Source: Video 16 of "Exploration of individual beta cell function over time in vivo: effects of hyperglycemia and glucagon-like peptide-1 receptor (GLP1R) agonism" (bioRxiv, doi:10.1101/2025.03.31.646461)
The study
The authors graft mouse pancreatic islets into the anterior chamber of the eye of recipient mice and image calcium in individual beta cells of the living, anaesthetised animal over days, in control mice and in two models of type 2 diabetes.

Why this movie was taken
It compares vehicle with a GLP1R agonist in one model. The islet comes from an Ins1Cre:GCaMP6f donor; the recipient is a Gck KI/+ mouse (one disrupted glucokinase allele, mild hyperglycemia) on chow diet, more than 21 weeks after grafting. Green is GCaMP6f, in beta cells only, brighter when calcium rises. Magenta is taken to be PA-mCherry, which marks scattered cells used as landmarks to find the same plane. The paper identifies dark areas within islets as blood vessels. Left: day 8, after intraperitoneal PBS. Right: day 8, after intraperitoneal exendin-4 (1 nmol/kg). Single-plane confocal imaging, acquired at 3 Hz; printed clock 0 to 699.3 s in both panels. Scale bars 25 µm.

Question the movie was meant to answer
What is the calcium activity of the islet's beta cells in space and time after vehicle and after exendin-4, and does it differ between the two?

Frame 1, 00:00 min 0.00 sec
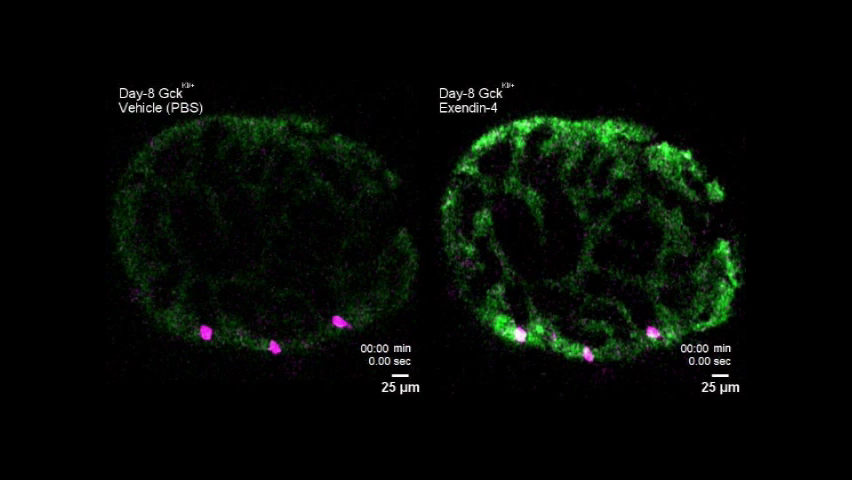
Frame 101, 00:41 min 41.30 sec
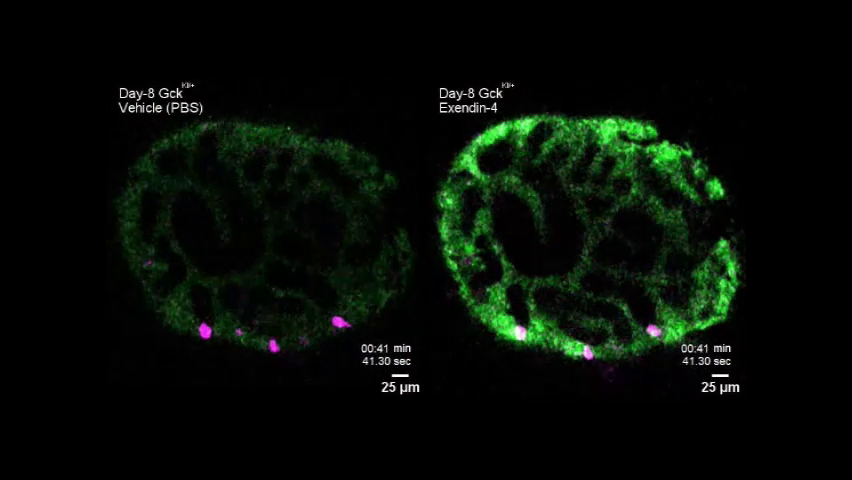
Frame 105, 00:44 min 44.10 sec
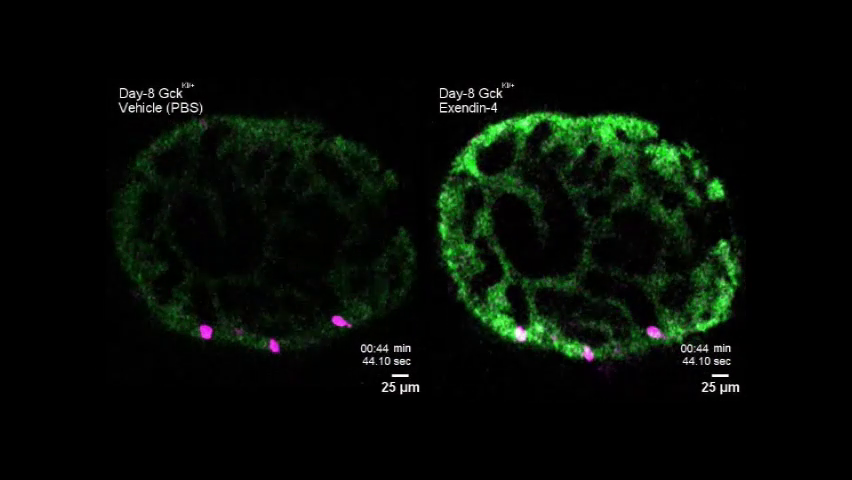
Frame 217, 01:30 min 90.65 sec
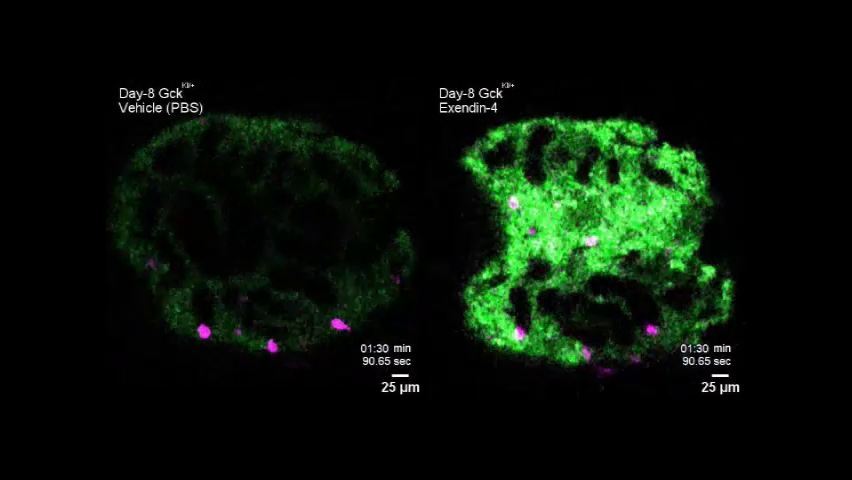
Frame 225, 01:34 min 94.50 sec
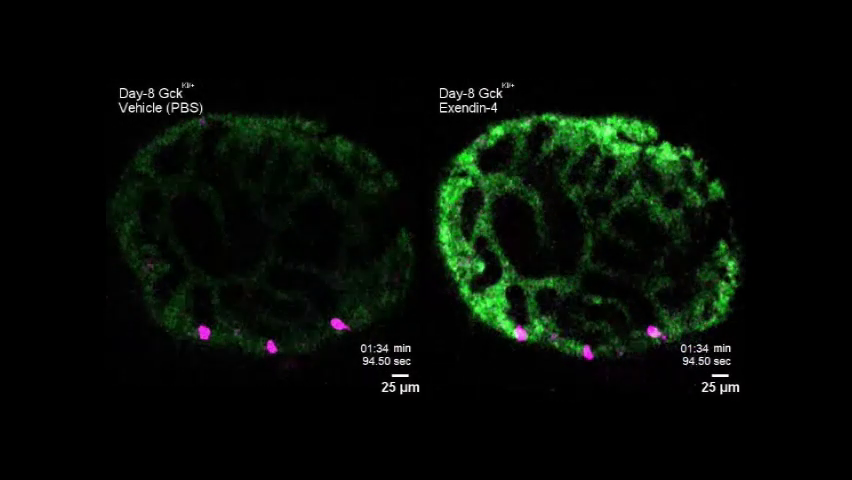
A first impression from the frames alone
The left margin runs on its own slow schedule and switches from non-follower to driver. Seen: the left margin joins the first episode last (0-100 s) and leaves it last (by about 160 s). It mostly stays out of the regional pulses at 237-308 s. It then leads or helps lead the waves at 350 and 419 s, and again quiets last; at frame 1094 a compact left patch is still bright while the rest of the margin has faded. Inference: this region may have its own slow metabolic or cAMP-driven cycle, loosely coupled to the rest. When its high phase overlaps neighbours near threshold it would ignite waves; otherwise waves would die at its border. Notes describe individual lags, but not one domain with a shifted slow cycle whose phase decides whether waves are complete.

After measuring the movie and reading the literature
One islet edge switches off late, inconsistently
After exendin-4, the left edge of this one islet rose late in one of three active episodes, was the last or joint last to go quiet in two of two, and barely responded in three of three measured windows of regional calcium pulses, yet it joined both islet-wide pulses and led none of three well-timed rises, so neither a separate clock nor a driver role is shown.

What could not be tested comes first. One plane and about two slow cycles cannot establish a separate clock or a driver, and the three apparent earlier sessions of this islet are too quiet to show whether the pattern persists. Cause and mechanism are untested.

Exendin-4 wakes this islet unevenly. After vehicle the left margin is nearly flat; after exendin-4 it changes several-fold. I registered the movie, rejected structurally mismatched frames, followed seven rim sectors, and repeated the main measurements in landmark-matched frames.

The first reader saw something real. At the start, the right, upper and upper-left margins are well on while the left is at 9% of its range. It peaks near 115 s as others fall, and half-falls at 151 s, against 94-133 s elsewhere. It barely responds in any of three windows of regional pulses, though its upper and lower neighbours are weak there too. Focus is an unlikely cause, since the main lag survives landmark matching, but that check has few frames during the pulses.

Several measurements go against the proposed story. Late switching on occurs in one of three episodes. The left joins both islet-wide pulses, and leads none of three well-timed rises, at 212, 333 and 350 s; at 350 s the upper right is already high and the left edge follows, ahead of the top and bottom. It is last off in episode 1, but in episode 2 it is not separable from the upper left. Its two offsets are 303 s apart, the others' 309-346 s, so the delay closes.

Only the wave near 420 s suits a driver. The left stays on while most of the rest dims, and activity returns from its lower border towards the right (rho 0.85). The upper arm has no gradient (rho 0.09), and a few upper-right tiles start equally early. I think another source is at least as likely.

One of two other exendin-4 movies, a high-fat-fed islet, also has a late block, with some sectors that break the pattern. The wild-type islet is nearly uniform after 200 s, less so before. One islet per condition supports no rule.

The paper plots an average trace and a raster without positions, and boxes leaders at the upper margin. Fig. 4 and the supplementary figure images were not opened. Moving leaders (PMC11820133) and partial waves (PMC8397709) are known. What remains is a single case: an edge transiently delayed by tens of seconds. Longer volumetric recordings with a regional cAMP or metabolic reporter would separate a delay from a clock.

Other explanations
(1) Focus or motion. Against: the shift survives landmark matching; left structural match 0.71-0.94. For: heavy distortions, unseen planes, and left match is lowest (0.71-0.77) at 200-300 s, when the pulses are skipped. About 7%.
(2) Independent slow oscillator. For: late on and off in episode 1. Against: about two cycles; offsets 303 s apart against 309-346 s elsewhere, so the lag collapses; the left joins 2 of 2 islet-wide pulses. About 12%.
(3) Uneven onset of the exendin-4 effect (paper: data within 5 min of injection). For: the lag is largest early; the HFHS islet also starts unevenly. Against: the left still skips pulses at 237-308 s after responding fully. No drug or blood-flow measurement. It could be the cause of the best explanation; about 25%.
(4) Fixed leader. Against: the left leads 0 of 3 well-timed rises; the paper boxes leaders at the upper margin. About 3%.
(5) Out-of-plane or upper-right source for the 420 s wave. For: early tiles near 40 degrees and no gradient in the upper arm. About 55% for that wave.

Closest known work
Nearest opened: PMC11820133 (passages). 3D imaging of isolated islets; peripheral leaders change between oscillations, with a substantially changing wave axis in 57% of 25 islets. Same: the leading site moves. Left as new: a contiguous edge delayed by tens of seconds, skipping 3 of 3 regional-pulse windows, after exendin-4 in vivo, in one islet.
PMC8397709 (passages): same eye approach; partial and full waves and superwaves in three islet areas. Same: waves covering part of the islet. Differs: 133 s recordings, shorter than these episodes.
Not opened, abstract openings only: PMC10826511 (exendin-4 in slices, activation and deactivation), which may contain cell-level delays that narrow the novelty; PMC8021717, PMC3554663, PMC5743929 (time scales, waves and heterogeneous coupling).

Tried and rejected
First crop cut off the right of the islet; redone. Sector timing of the 425 s event is meaningless for the left, which never dropped. Window cross-correlation gave left lags of +47, +17 and 0 s, but from short trend-dominated windows with similar instability elsewhere (upper-right -24 s in episode 2), so half-crossings are used. Episode-1 half-rise times are unreliable for sectors already on at the first frame (bottom subsample range 15-74 s). Upper-right half-fall in episode 2 depends on frame choice (449 s, or 440.5 s with landmarks). For videos 9, 12 and 13 the automatic crop trimmed the top and some sectors were empty. Correction: my first version counted four regional pulses; three windows were measured. It also called the dip boundary sharp; it is graded at the top.

